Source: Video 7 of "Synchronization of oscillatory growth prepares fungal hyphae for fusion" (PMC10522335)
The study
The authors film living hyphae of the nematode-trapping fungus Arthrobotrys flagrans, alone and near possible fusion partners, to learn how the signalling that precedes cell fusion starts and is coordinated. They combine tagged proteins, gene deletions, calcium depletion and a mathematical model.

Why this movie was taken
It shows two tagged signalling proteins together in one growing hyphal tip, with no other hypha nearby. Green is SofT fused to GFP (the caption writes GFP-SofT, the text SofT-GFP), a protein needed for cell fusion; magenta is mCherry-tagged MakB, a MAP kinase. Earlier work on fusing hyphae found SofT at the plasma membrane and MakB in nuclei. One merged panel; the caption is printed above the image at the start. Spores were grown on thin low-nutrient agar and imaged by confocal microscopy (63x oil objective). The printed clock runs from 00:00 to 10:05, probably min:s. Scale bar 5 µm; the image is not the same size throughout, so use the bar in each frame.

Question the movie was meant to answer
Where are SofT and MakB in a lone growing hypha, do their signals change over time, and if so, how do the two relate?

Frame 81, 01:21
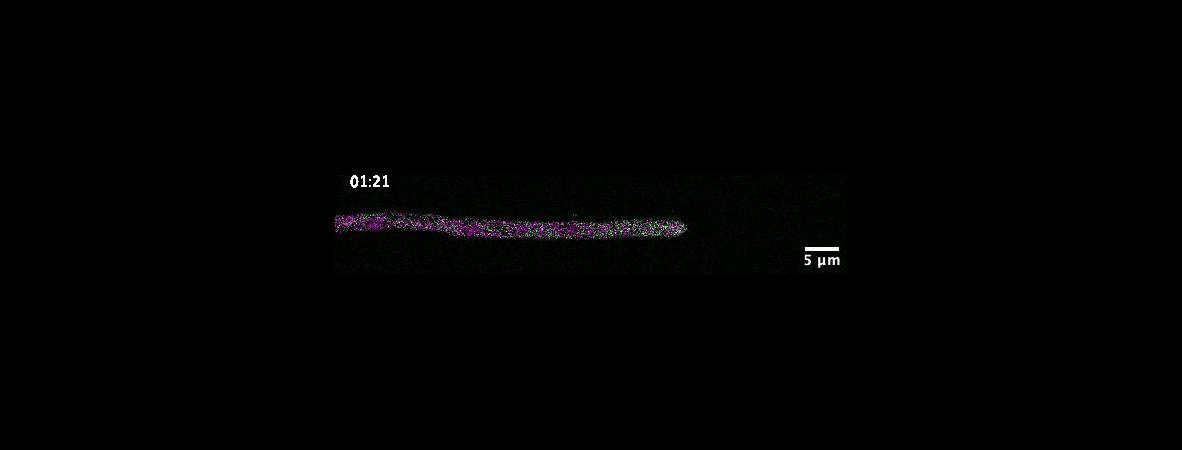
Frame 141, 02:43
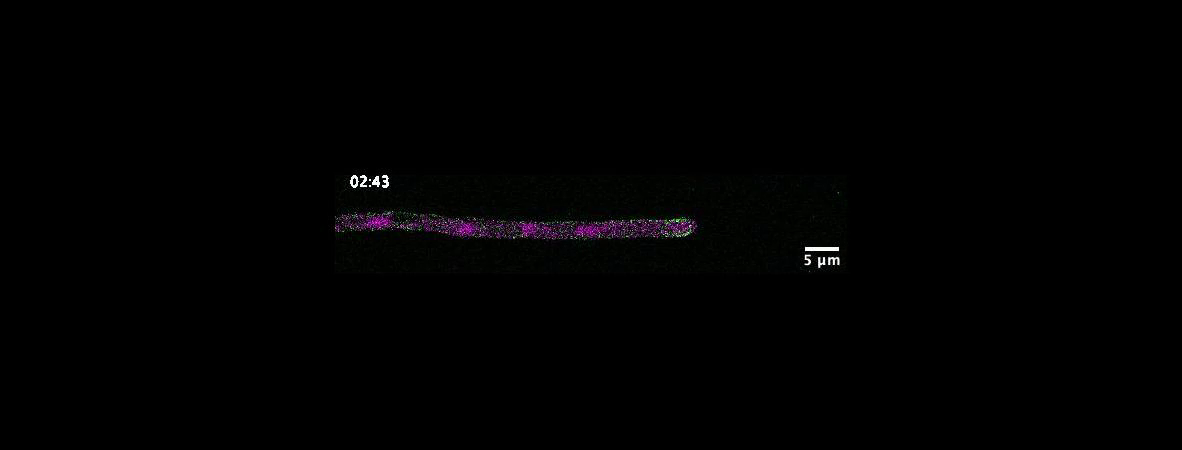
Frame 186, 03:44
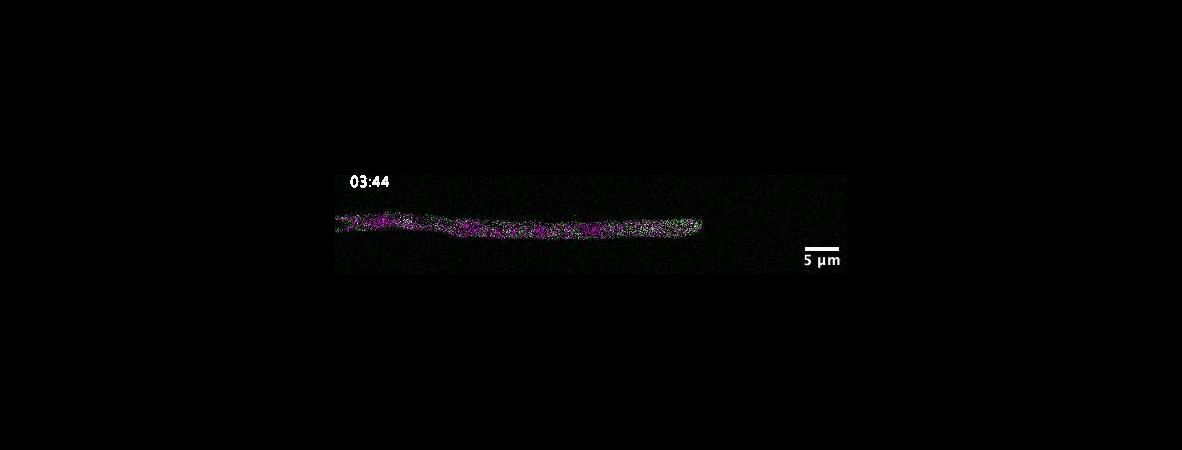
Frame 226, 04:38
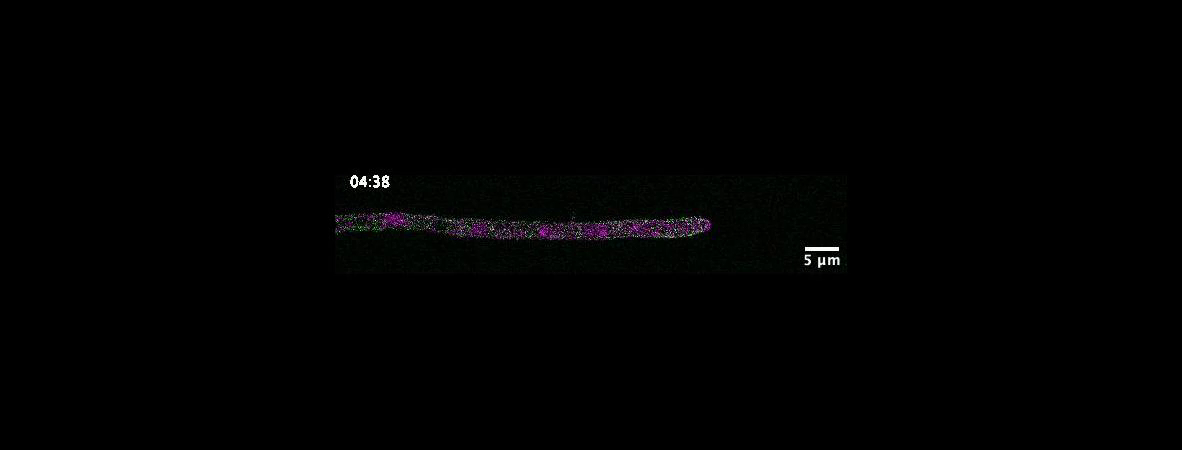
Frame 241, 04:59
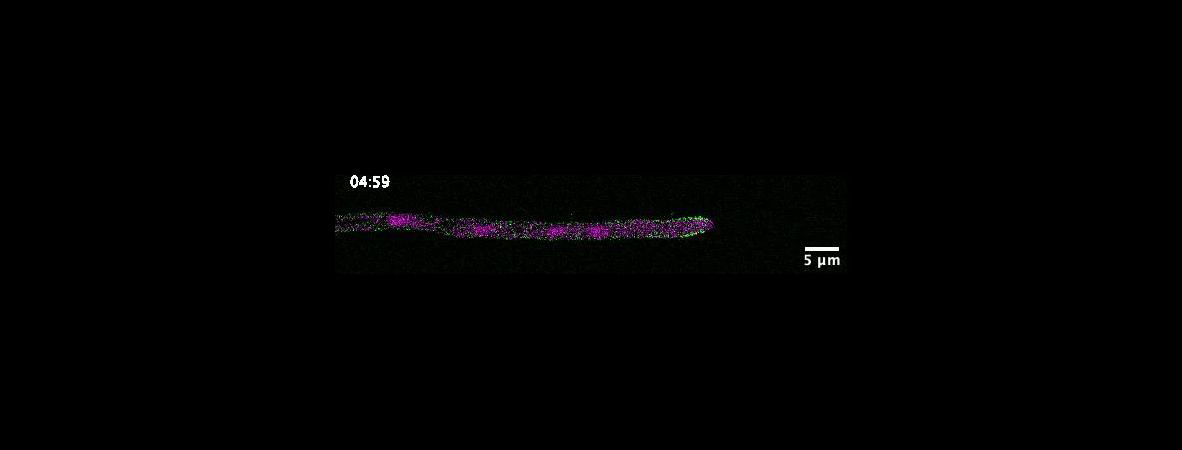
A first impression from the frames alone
A lone hypha cycles cortical SofT and probable nuclear MakB in phase, every 2.2-2.3 min. The frames show five rounds. SofT outlines the tip most fully near 00:27, 02:43, 04:59, 07:08 and about 09:20, and MakB's patches sharpen each time. From other work, SO and MAK-2 alternate at the tips of interacting Neurospora germlings. Here no partner is visible and the two proteins are active together in different compartments. Inference: one internal oscillator probably drives both membrane binding of SofT and nuclear entry of MakB, so the antiphase seen in fusing cells would be between partners, or would arise only after contact. The spacing shows no obvious damping or drift over 10 min.

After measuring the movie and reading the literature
Lone hypha pulses two signalling proteins together
In a fungal thread growing alone, one fusion protein moves onto the cell membrane at nearly the same time as a kinase gathers in probable nuclei, about every 2.25 minutes; the source paper already reports this from the same movie.

A hypha of Arthrobotrys growing alone in Video 7 shows five rounds of a joint event. SofT leaves the cytosol and outlines the plasma membrane, while MakB brightens in patches behind the tip. Over 90 distinct images, SofT cortex/lumen peaks at 14, 163, 299, 428 and 564 s, and MakB contrast follows with correlation 0.83 about 7 s later; period about 135 s. The first reader's times are right.

The patches are probably nuclei: they fill gaps in SofT that persist between pulses, and in 4 of 4 tracked gaps MakB rises by about 57-69% in the same phase. There is no nuclear marker. Focus is a poor explanation, because the two channels change oppositely in the shaft and edge sharpness is not rhythmic. In this hypha SofT binding is simultaneous, within a frame interval, along 45 µm; Video 1 does not clearly repeat that (tip-to-far correlation 0.43).

The rhythm recurs for SofT in Video 1 and for MakB in Video 6, and the joint in-phase relation in the one other movie with both proteins, Video 8 before interaction (r = 0.80): 2 of 2 hyphae.

This is already the source paper's result. Its abstract, Results and Fig. 3d-e state and plot it from this movie, with the same contrast to antiphase in fusing cells. A later Neurospora paper cites it.

The single-oscillator inference is untested: the deletions it needs are not in the movies. That antiphase needs contact is contradicted by Video 8, where it appears across a gap. That antiphase lies between partners is supported in that one pair (nuclear MakB of the two hyphae alternates).

One lead goes beyond the paper's description, and its decisive tests are missing. In T1 of Video 8, lateral SofT stays in step with nuclear MakB during dialogue (r = 0.95 and 0.75), while apical SofT runs about 0.6 cycle away. The SofT-only fusion in Video 5 shows a similar apex/lateral split on a phase map. Against a general rule: T2's partner-facing edge is only a quarter to a third of a cycle from its far edge, T1's MakB rhythm is weak in the second window, and the fixed apex region includes cytosol. Inference only: a local SofT pool near the partner shifts phase while the wider rhythm continues. One search found no earlier report.

Verdict: observation confirmed, already in the source paper; one modest lead.

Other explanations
1. Focus drift or rocking. Against: channels change oppositely in the same region; edge sharpness not rhythmic. Under 0.03. A direct inert-marker control is missing.
2. Bleed-through or display merge. Against: MakB patches lie where SofT is lowest. Under 0.03. Raw channels were not available.
3. Unseen partner outside the crop. Not testable in the file; the paper states that none was near. About 0.05.
4. Separate oscillators locked by growth or calcium. Not excluded; calcium chelation stops SofT tip recruitment. About 0.35.
5. MakB reaches the tip rim before SofT. Lead of 12-30 s in Video 7 and before nuclear MakB in Video 6, but mask-dependent and unsettled in Video 8. Not claimed.

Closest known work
Nearest: PMC10522335 (source; opened): same movie, same result, same cell-autonomous reading. Nothing of the main finding is left as new except detail (45 µm extent; patches in SofT gaps).
PMC13075794 (Neurospora EOP-1; passages opened): autonomous EOP-1 oscillation in non-interacting germlings; says SO does not show this there; cites the Arthrobotrys in-phase result.
PMC4238974 (HAM-5; passages opened): MAK-2 complex and SO alternate at interacting tips; MAK-2 also nuclear; HAM-5 rhythm coordinated over about 200 µm. Differs: interacting cells.
PMC6455062 (review; passages opened): SO and MAK-2 out of phase at communicating tips.
Fleissner 2009 and Haj Hammadeh 2022 not opened. One search for a lateral/apical SO split gave no match.

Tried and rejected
Growth speed as pacemaker: weak 135 s component (power 6; best 145 s), so not resolved. MakB tip-rim lead: mask-dependent. In Video 1, SofT near the tip and far from it correlate only 0.43, and far peaks mostly differ from tip peaks by 10-35 s, which does not support strict whole-hypha simultaneity beyond Video 7; the mask there was coarse. First segmentation failed. In a check T1's tip was clipped by my crop once past column 264, so dialogue was re-measured in checks. Video 5 was mapped, not quantified by region, and its clock was not used.

